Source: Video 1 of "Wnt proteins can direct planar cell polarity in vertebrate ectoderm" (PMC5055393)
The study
The authors use Xenopus laevis embryos to ask whether secreted Wnt ligands affect planar cell polarity, the coordinated orientation of cells across a tissue plane, in the early ectoderm.

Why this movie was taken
The authors wanted an endogenous structure that might show polarity at midgastrula stages, and looked at microtubules. Clip170-GFP (green) binds microtubule plus ends, appearing as moving foci (comets). Its RNA was injected into the left animal-ventral blastomere of eight-cell embryos; the right one received RNA for a red tracer, TurboFP635, with or without Wnt5a RNA. This is one ectodermal cell of a stage 11 embryo; the caption does not say whether it is a control or Wnt5a embryo (the text cites the video when describing controls). Single panel, only green visible. Zeiss LSM 880 confocal, 63x oil objective; 12 frames, one every 2.5 s (about 27.5 s). No scale bar; the direction of the tracer clone and body axes is not marked.

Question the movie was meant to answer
In which directions do Clip170-GFP foci move in an ectodermal cell, and do they share an orientation?

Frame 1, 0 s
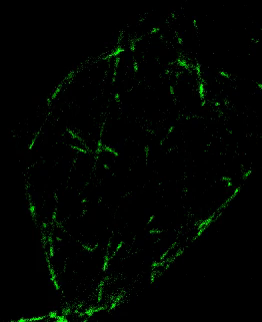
This ectodermal cell of a stage 11 embryo carries a microtubule array whose plus ends add tubulin until they stall or switch to shrinkage. In other cells, Clip170 is recruited with EB proteins to growing ends and falls off within seconds behind them, so each Clip170-GFP comet should mark a polymerizing tip rather than a whole microtubule. Growth direction matters because an array biased along one axis could carry polarity cargo to one side of the cell, as proposed in fly wing epithelium. The movie asks whether this cell has such a bias.

Dozens of plus ends carry Clip170-GFP now, so the array is probably growing actively. Some comets lie scattered through the interior, while long streaks follow the cell margin, where microtubules probably bend along the cortex or several tips overlap. Many interior comets lie roughly along the cell's long axis, but others cross it, including a small cluster of differently angled streaks in mid-cell, so alignment is partial at best. Some comets taper from a bright end into a faint tail, hinting at a heading, but only displacement can establish direction. Even a shared orientation could reflect cell shape, and with the tracer clone's direction unmarked it could not be tied to Wnt5a.

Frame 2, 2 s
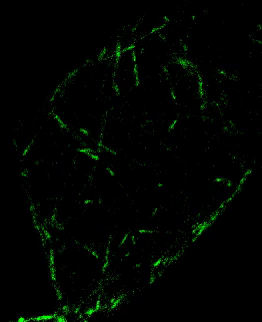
Microtubule plus ends advance over this interval, but not all in one direction. Several comets near the cell's broad end and along one lateral margin shift toward the narrow end, while others deeper inside shift the opposite way. Two more, one near the narrow end and one by the far margin, appear to cross the cell toward the opposite side. This already argues against a single shared heading, although links between just two frames are provisional.

Where comets can be matched, most move along their own axis with the fainter tail behind. This supports the earlier guess about heading and fits tip growth better than microtubules being dragged sideways. A few streaks, including one in the mid-cell cluster, dim in place, as expected if Clip170 leaves a tip that stalls or begins to shrink; drift out of focus could look the same. A comet now near the near lateral margin lies in line with one streak of the mid-cell cluster and trails a faint tail back toward it, so it is probably a tip from the cluster growing outward. Its jump is longer than its neighbours', so a tip newly entering the focal plane remains possible.

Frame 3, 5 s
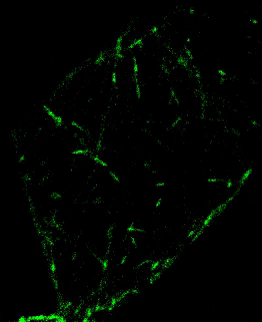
Neighbouring microtubules in this cell are growing in opposing directions. From the mid-cell cluster, two plus ends advance obliquely toward the narrow end and far margin, while one next to them appears to slip the opposite way, and two comets closer to the near lateral margin shift outward toward that margin and the broad end. A comet close to the broad end lengthens toward the narrow end, whereas one in the lower interior probably heads toward the broad end. Several others run crosswise, including one moving inward from the far margin. Such mixed headings in one region fit tips radiating from multiple interior sites, or microtubules overlapping with opposite polarity, better than one uniformly polarized array.

Most traceable tips advance by about a comet length or less, so crowded matches remain provisional. The curved streak at the broad end fades and breaks up, perhaps as Clip170 leaves slowing tips or as they drift out of focus. Margin streaks persist while their bright spots shift, consistent with continued growth along the cortex.

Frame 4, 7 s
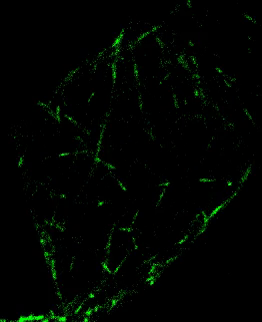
Neighbouring tips keep growing along their own separate paths, and a third consecutive interval makes several headings firmer. From the mid-cell cluster, two Clip170-GFP comets advance again, obliquely toward the narrow end and far margin. The one beside them, whose opposite slip was tentative, has now clearly moved toward the near lateral margin, leaving a faint tail along its path. The crosswise comet near the far margin also continues inward.

Below the broad end, the long double streak resolves into two comets, one behind the other, both advancing toward the narrow end. A local bundle or shared track probably guides these microtubules. Near the narrow end, two comets instead converge obliquely into a V, while a short streak in the lower interior appears to extend toward the broad end. Polarity may therefore be shared within small groups of microtubules, but not across the cell.

New streaks near the near margin could be fresh growth or tips entering focus.

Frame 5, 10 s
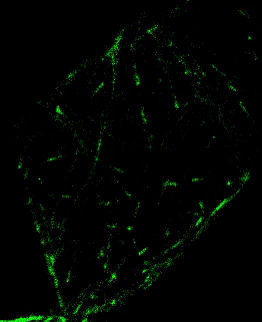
Opposing growth in this cell now shows most directly in mid-cell, where two crosswise microtubules grow almost head-on. The comet moving inward from the far margin advances again, while another on nearly the same line moves toward that margin, closing much of the gap. Clip170-GFP thus marks antiparallel plus ends within a small region, so even a shared crosswise axis need not mean shared polarity.

Other headings persist: the paired tips below the broad end still advance toward the narrow end, the mid-cell comets continue on their diverging paths, and a lower-interior comet moves on toward the broad end. Such steady runs over several intervals fit sustained polymerization rather than random flicker.

The V near the narrow end collapses to a compact spot with faint arms, so its two tips have now met; whether they stop, deflect or pass each other cannot be told yet. Along the far margin, the long bright stretch of Clip170 moves toward the broad end, probably one or more tips growing along the cortex.

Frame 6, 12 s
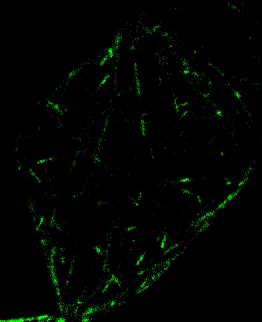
Microtubules near the narrow end grow through a crossing. The compact spot at 10 s now opens as an inverted V whose arms extend toward the narrow end, so the two tips most likely crossed, perhaps at slightly different depths, and kept polymerizing.

The near head-on crosswise tips in mid-cell also give no sign of blocking each other. The inward comet has advanced with faint signal on both sides, and a short streak beside it may be its counterpart passing by, though that match is uncertain.

The far margin itself carries opposing growth. In its narrow half, several neighbouring tips advance together toward the narrow end, a local parallel group probably guided by the nearby cortex, while in its broad half the bright stretch keeps moving along the cortex toward the broad end. Near the broad end, one comet grows toward that end beside the paired tips heading away, and another continues to the near margin. Alignment therefore remains local, with opposing polarity across the cell.

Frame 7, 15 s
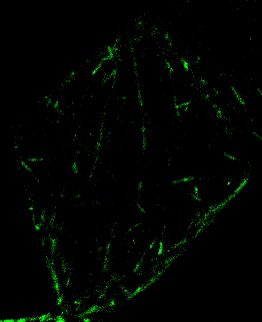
Plus ends that meet in this cell mostly keep growing. In mid-cell just past the centre toward the narrow end, the two Clip170-GFP comets that formed a small, faint V separate: one moves toward the broad end, the other obliquely toward the narrow end and far margin. The inverted V near the narrow end also spreads further while its apex fades, supporting the crossing read at 12 s.

Opposing growth persists beside the broad end, where one comet runs down along the near margin while its inner neighbour heads back toward that end. The paired tips below still advance toward the narrow end, and two comets reach closer to the near margin. More tips in the narrow half do head toward the narrow end, perhaps guided by the tapering cortex, so a regional bias is possible without a cell-wide one.

One short interior streak disappears, so its tip probably stopped growing or left focus.

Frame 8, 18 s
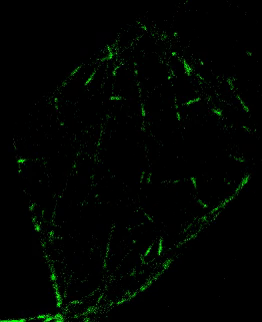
Crossing microtubules in this cell resolve into separate growing tips. Below the broad end, a cluster of joined Clip170-GFP comets splits as one runs crosswise toward the far margin and another toward the narrow end. Two touching comets farther along that side also part, one toward the broad end and the other toward the far margin. These encounters again show no sign of a shared heading.

Not every tip persists. Of the paired tips below the broad end, the trailing one advances, but the leading one largely fades, consistent with stalling, shrinkage or leaving focus. The inward crosswise comet moves on but dims. Meanwhile, a short crosswise streak brightens near the broad end where only a faint spot lay; its faint side suggests growth toward the near margin.

Another crosswise comet has reached that margin, leaving a bright tip there. Whether it will stop or bend along the cortex is not yet clear.

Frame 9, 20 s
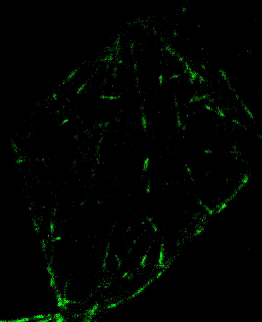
Microtubules lying side by side grow in opposite directions in this cell. In mid-cell, two almost parallel Clip170-GFP comets that sat next to each other at 18 s pull apart, one toward the broad end and the other toward the narrow end. A shared axis here clearly does not mean shared polarity.

The other parted pair also keeps diverging: one tip heads for the broad end while its partner reaches the far margin. In the narrow half, several comets still advance toward the narrow end, one now touching the far cortex, so a regional bias remains possible. Near the broad end, the crosswise streak lengthens toward the near margin, supporting the heading guessed at 18 s.

Cortical contact may stop some growth: the tip that had reached the near margin stays put without an obvious turn and loses about 40% of its signal, probably as Clip170 slowly leaves a stalled end. At the cell's narrow tip, where comets had been running down the near margin, Clip170 signal roughly doubles, perhaps because plus ends gather at that corner. The inward crosswise comet has almost vanished, from stalling or loss of focus. Along the far margin, the double streak breaks into separate patches, as expected if several cortical tips had overlapped.

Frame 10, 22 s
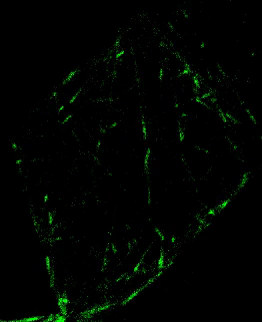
The microtubule pair that separated in mid-cell keeps growing apart, making the antiparallel reading firmer. One Clip170-GFP comet extends toward the broad end, almost meeting another that advances toward the narrow end on nearly the same line. Beside these, a further comet runs toward the narrow end while a neighbour nearer the broad end moves the other way.

Regional trends persist too. In the narrow half, several tips advance toward the narrow end or far cortex, one trailing a long faint tail, but a short comet among them probably heads back. Along the far cortex, patches in the narrow half slide toward the narrow end while those in the broad half now hold position; patches along the near margin shift toward the broad end.

Tips end differently. The crosswise streak near the broad end nearly vanishes, from stalling or loss of focus. Two tips that reached the far cortex, one in each half, stay bright but barely advance, suggesting contact can slow growth before Clip170 leaves.

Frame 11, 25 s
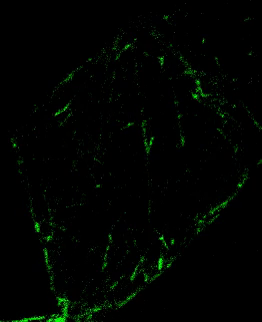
Antiparallel microtubules in mid-cell grow past each other. The two Clip170-GFP comets that were almost meeting on one line at 22 s now overlap side by side as a V, the upper tip having advanced toward the narrow end and its partner toward the broad end. Neither was visibly stopped, so they probably run in slightly offset tracks. The comet that followed its own path toward the narrow end below them has faded, from stalling or loss of focus.

Other headings remain mixed. One tip runs crosswise toward the far margin with its tail behind, two others extend toward the broad end, and a comet near the near margin advances obliquely toward that cortex. In the narrow half, several tips still grow toward the narrow end, so the regional trend holds, but nothing unites the cell.

The tip touching the far cortex again barely advances yet keeps its Clip170, suggesting slow growth there rather than immediate shrinkage.

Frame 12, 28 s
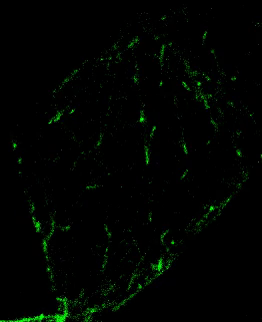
The two microtubules that formed a V in mid-cell have now grown past each other. One Clip170-GFP comet advances toward the narrow end and its partner toward the broad end, leaving a gap between them, which supports antiparallel growth along offset tracks. Below them, the comet that had faded at 25 s brightens again farther along its path toward the narrow end, so it probably kept growing and had only slipped in focus or lost some Clip170.

Elsewhere, two comets extend toward the broad end, a mid-cell neighbour continues toward the narrow end, and another moves obliquely toward the near margin. The dense cluster in the broad half breaks into separate streaks, probably as overlapping tips diverge. New interior streaks could be fresh growth or tips entering focus. The tip touching the far cortex still hardly moves but keeps its Clip170, so cortical contact need not release it promptly.

Over these 28 seconds, plus ends share headings locally, with a modest bias in the narrow half, but no cell-wide orientation. One cell of unstated treatment cannot exclude a weak bias or test Wnt5a's effect.

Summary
Microtubules in this ectodermal cell grow at plus ends that carry Clip170-GFP. In other cells Clip170 exchanges at tips within a fraction of a second (cited in PMC8664194), so each moving comet should report polymerization. At 0 s dozens of tips are scattered through the interior, and streaks follow the margins, where microtubules probably bend along the cortex. From 2 to 7 s neighbouring tips from a mid-cell cluster set off on separate paths, while paired tips below the broad end advance toward the narrow end. The clearest tips advance about 3 to 4% of the cell's length per 2.5 s interval, close to one comet length. One from the cluster can be followed obliquely toward the far cortex until 22 s, and one from the lower interior toward the broad end for the whole movie, over about 40% of the cell's length. At 10 s two crosswise tips grow almost head-on. From 12 to 15 s tips near the narrow end cross and keep growing. From 18 to 20 s touching and side-by-side comets part in opposite directions, and at 25 to 28 s another antiparallel pair passes. Meanwhile single comets fade, from stalling, shrinkage or loss of focus, and new ones appear. The array thus stays active while its tips turn over.

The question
Clip170-GFP foci move toward the broad end, toward the narrow end and crosswise toward both lateral margins. Of 77 steady three-frame runs, 35 headed toward the narrow end, 26 toward the broad end and 16 crosswise. Runs overlap, and nearly a third could be chance matches, but no cell-wide direction emerges. The clearest evidence is the opposing pairs at 10, 20 and 25 to 28 s, and the far margin, where tips run toward opposite ends from about 10 to 18 s. The narrow half shows a modest bias toward the narrow end; the broad half is nearly even. Fly distal wing cells offer a parallel: their microtubules share an axis without a plus-end bias (PMC4810745). The movie answers partly: it shows mixed headings clearly, but cannot exclude a weak bias. With one cell, no marked tracer direction and unstated treatment, it says nothing about Wnt5a.

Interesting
1. Comets recur on similar long-axis paths, notably one running from below the broad end into mid-cell (7, 15, 20 and 28 s), and an opposing tip uses nearly the same path from 20 to 28 s. Microtubules may follow shared bundles that guide tips in both directions. I am moderately sure; co-imaging labelled tubulin would test it.

2. Not all Clip170 foci move. A faint streak in the narrow half stays in nearly the same place from 0 to 28 s, and a compact spot near the far margin holds still from 0 to 15 s before fading. The streak could be successive tips on one track or Clip170 bound along a lattice. The spot could be a stalled end, or a Clip170 condensate of the kind overexpression produces in cultured cells (PMC8664194). My confidence is low; lower RNA doses and an EB marker would separate these.

3. Tips that reach the cortex can stop without losing Clip170 at once. Two at the far margin barely advance yet stay bright from about 20 to 28 s, and one at the near margin stays in place from 18 s while dimming. One interior crosswise tip also stalls, from 5 to about 12 s, so pausing is not special to the cortex. Whether cortical sites differ in capturing plus ends is a guess from three events. Dwell times could be measured around the whole cortex alongside a core PCP protein, then compared after disrupting CLASP, which suppresses catastrophe at physical barriers (PMC6035287).

